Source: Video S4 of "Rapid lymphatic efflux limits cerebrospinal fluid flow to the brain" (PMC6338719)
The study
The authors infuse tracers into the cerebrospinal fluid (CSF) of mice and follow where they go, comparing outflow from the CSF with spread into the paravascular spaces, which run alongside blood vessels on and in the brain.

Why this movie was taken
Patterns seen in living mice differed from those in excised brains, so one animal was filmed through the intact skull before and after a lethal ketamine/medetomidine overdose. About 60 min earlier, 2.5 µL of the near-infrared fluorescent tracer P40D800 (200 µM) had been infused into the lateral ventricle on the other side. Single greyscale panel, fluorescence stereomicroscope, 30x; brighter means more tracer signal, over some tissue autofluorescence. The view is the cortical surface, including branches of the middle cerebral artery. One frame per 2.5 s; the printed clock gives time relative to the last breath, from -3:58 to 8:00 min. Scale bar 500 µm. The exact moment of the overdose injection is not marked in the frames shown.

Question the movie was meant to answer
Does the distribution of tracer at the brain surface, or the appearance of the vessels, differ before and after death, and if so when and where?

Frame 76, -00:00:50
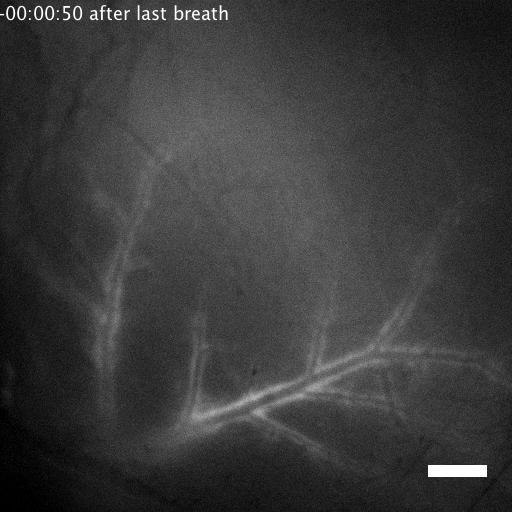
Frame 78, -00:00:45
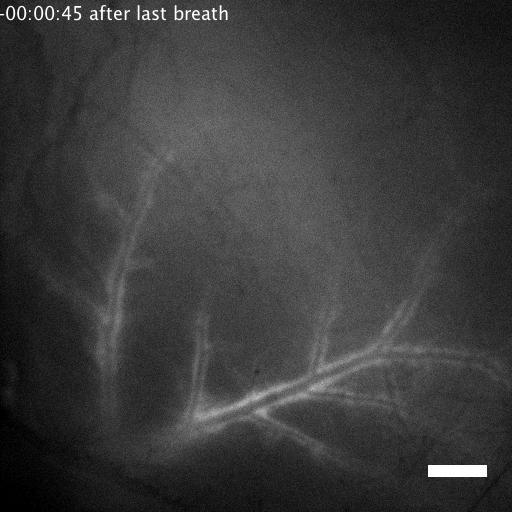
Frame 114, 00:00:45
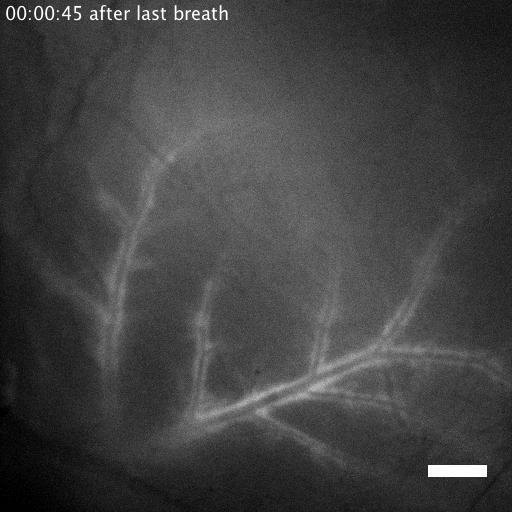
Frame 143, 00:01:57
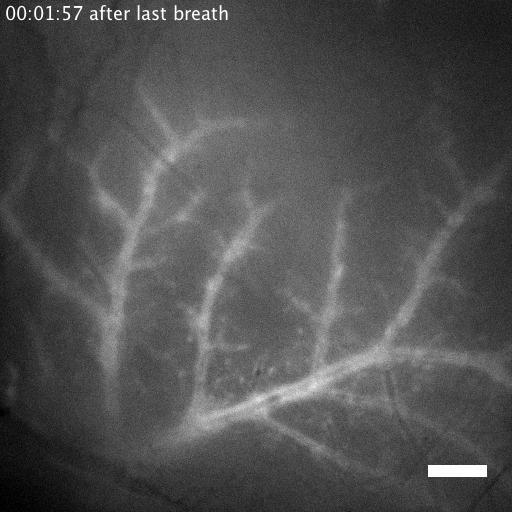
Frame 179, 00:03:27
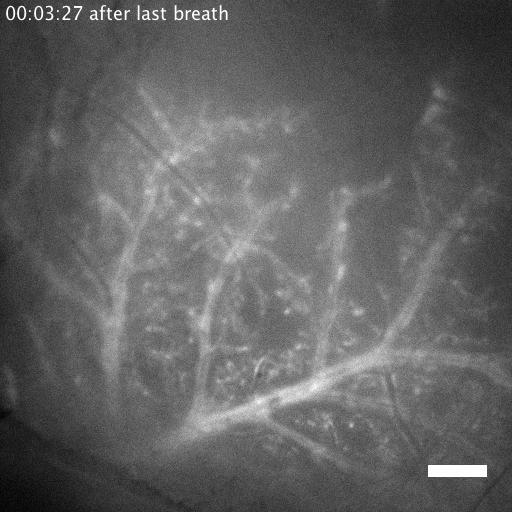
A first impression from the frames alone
A band of dimmer cortex sweeps ahead of the arterial filling, including across artery-free cortex. Measured in the earlier notes: a crescent 6-10% dimmer moves at about 40-50 µm/s (2.5-3 mm/min), 10-20 s ahead of the tracer filling. It crosses cortex between arteries, and separate arterial trees are reached in order of straight-line distance. Established: spreading depolarization travels at a few mm/min through grey matter, with cell swelling and blood-volume changes that alter tissue optics. Inference: this is probably anoxic spreading depolarization seen by its optical effect, which would put a tissue event before the paravascular influx. Ketamine blocks many ordinary spreading depolarizations but anoxic ones are relatively resistant, so the overdose does not exclude it. The dimming itself is unexplained: swelling, a brief rise in blood volume and displacement of overlying CSF tracer are all possible.

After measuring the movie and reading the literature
A dim wave crosses cortex before post-death CSF rush
In one mouse filmed as it died, a faint dark band crossed the cortex at about 3 mm per minute roughly 50 seconds after the last breath, and over most of the view tracer filled the spaces along arteries some 10 to 15 seconds behind it, as a wave of electrical collapse in dying brain tissue would predict, though nothing electrical was recorded.

What cannot be tested comes first. There is one wave in one mouse, with no electrode, potassium, reflectance or no-tracer recording, and no second film through death. The cause of the band, and whether it triggers the influx, are inferences.

What is seen is firm. In motion-corrected images a single arc of dimmer cortex appears beside the middle cerebral artery trunk about 50 s after the last breath and leaves the top of the view about a minute later. Drift is under a pixel and the same measure finds almost nothing just before or after. Arrival fits an expanding circle at 3.0 mm/min (R2 0.95), and 2.9 mm/min in cortex free of visible vessels. The fit is not perfect: four of seven sectors run faster. The dip is usually about 4%, less than first claimed.

Does the band lead the tracer? When its timing is taken only from vessel-free cortex, filling is later at 951 of 953 vessel points, and the earliest filling is later in 70 of 70 blocks, by about 10-15 s. But a local dip before filling is seen at 574 of 953 points, against 0 of 953 in a control window, and at 0 of 102 on the trunk, where filling starts. So the lead is shown over the branches and extrapolated at the trunk and much of the left tree.

Terminal spreading depolarization is the best explanation. The speed is in its quoted range, spreading scattering changes occurred in all six rats imaged in cardiac arrest, and in mouse stroke a depolarization precedes CSF influx by about 30 s, according to a review. Against it, electrode delays in rat arrest suggested several foci rather than one front, and the silent trunk leaves room for fluid displaced by the filling itself. A pressure wave along arteries, the legend's wording, does not fit so slow a front across artery-free cortex. Why the cortex dims is open; it dims most over the probable ventricular glow.

The source paper partly has this: it describes a wave through the cortex with vasoconstriction and then tracer advance, and Fig. 5 shows the frames. It does not give the dimming, speed, lag or depolarization, and its Discussion invokes lost blood pressure. The nearest paper opened, a 2024 review, already draws the analogy between depolarization-linked CSF intake in stroke and the post-mortem intake reported here. Two likely closer papers could not be read.

What remains new is modest: the dim band itself, its speed, and its lead over filling. Overdose with DC electrodes in mice with and without tracer would settle the cause.

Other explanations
1. Displacement of surface CSF or tracer just ahead of the influx: about 7%. For: the band is absent at the trunk, where filling begins (0/102), so a disturbance started by the filling is not excluded. Against: constant-speed front in vessel-free cortex, largest dip over the ventricular glow. Needs a no-tracer animal; cannot be run.
2. Purely vascular wave (constriction or blood volume) without SD: about 4%. Constriction is visible, but the front crosses vessel-free cortex; a blood-volume change within SD remains possible as the cause of dimming.
3. Pressure wave along MCA branches (S4 legend): about 3%. Against: 50 µm/s is far too slow for a pressure wave and the arc ignores artery paths.
4. Drift, focus, flicker or compression: under 1% (control dips 0 of 953).

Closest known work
Nearest opened: PMC11163777, a 2024 review. Same: it describes stroke SD, constriction and CSF influx about 30 s later, and, citing a 2020 Trends Neurosci article, says this intake may be analogous to the post-mortem intake of Weed and of the present source paper. Differs: an analogy only, no wave seen in this movie.
PMC6338719 (opened): same movie; reports the wave, direction and following influx; not the dimming, speed, lag or SD.
PMC5742642 and PMC9259534 (opened): spreading scattering changes and anoxic SD in rat cardiac arrest; no CSF tracer.
PMC10390554 (opened): model of SD-driven perivascular flow, names cardiac arrest; no imaging.
PMC12175363 (opened): review of the stroke result. PMC11149354 (opened): cites Du 2022 on anoxic oedema.
PMC7375109, Mestre 2020 (tried, not available) and Du 2022 (not found): unread; either may contain a closer precedent.
Left as new: the travelling dim band in a tracer film at death, its 3 mm/min speed in vessel-free cortex, and the 10-15 s lead over filling, in 1 animal.

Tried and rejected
Drift/focus/duplicate-frame artefact; detector on pre-event frames and sampled over the movie. Selection bias in the local lag (650 of 953 points) tested with band times from vessel-free cortex only: order kept at 951 of 953. Local dip before filling everywhere: rejected, 574 of 953, and 0 of 102 at the trunk. Circle fit to brightening onset failed (R2 0.43-0.67, runaway source), as did a good circular order of filling (R2 0.36); neither is used. In a check the automatic lag in vessel-free cortex had a 10th percentile of -15 s, from a noisy onset threshold; not used. Automatic lumen width failed because axes missed vessel centres. PMC8967104 was an unrelated paper. Searches found no paper with this wave in a tracer film at death.

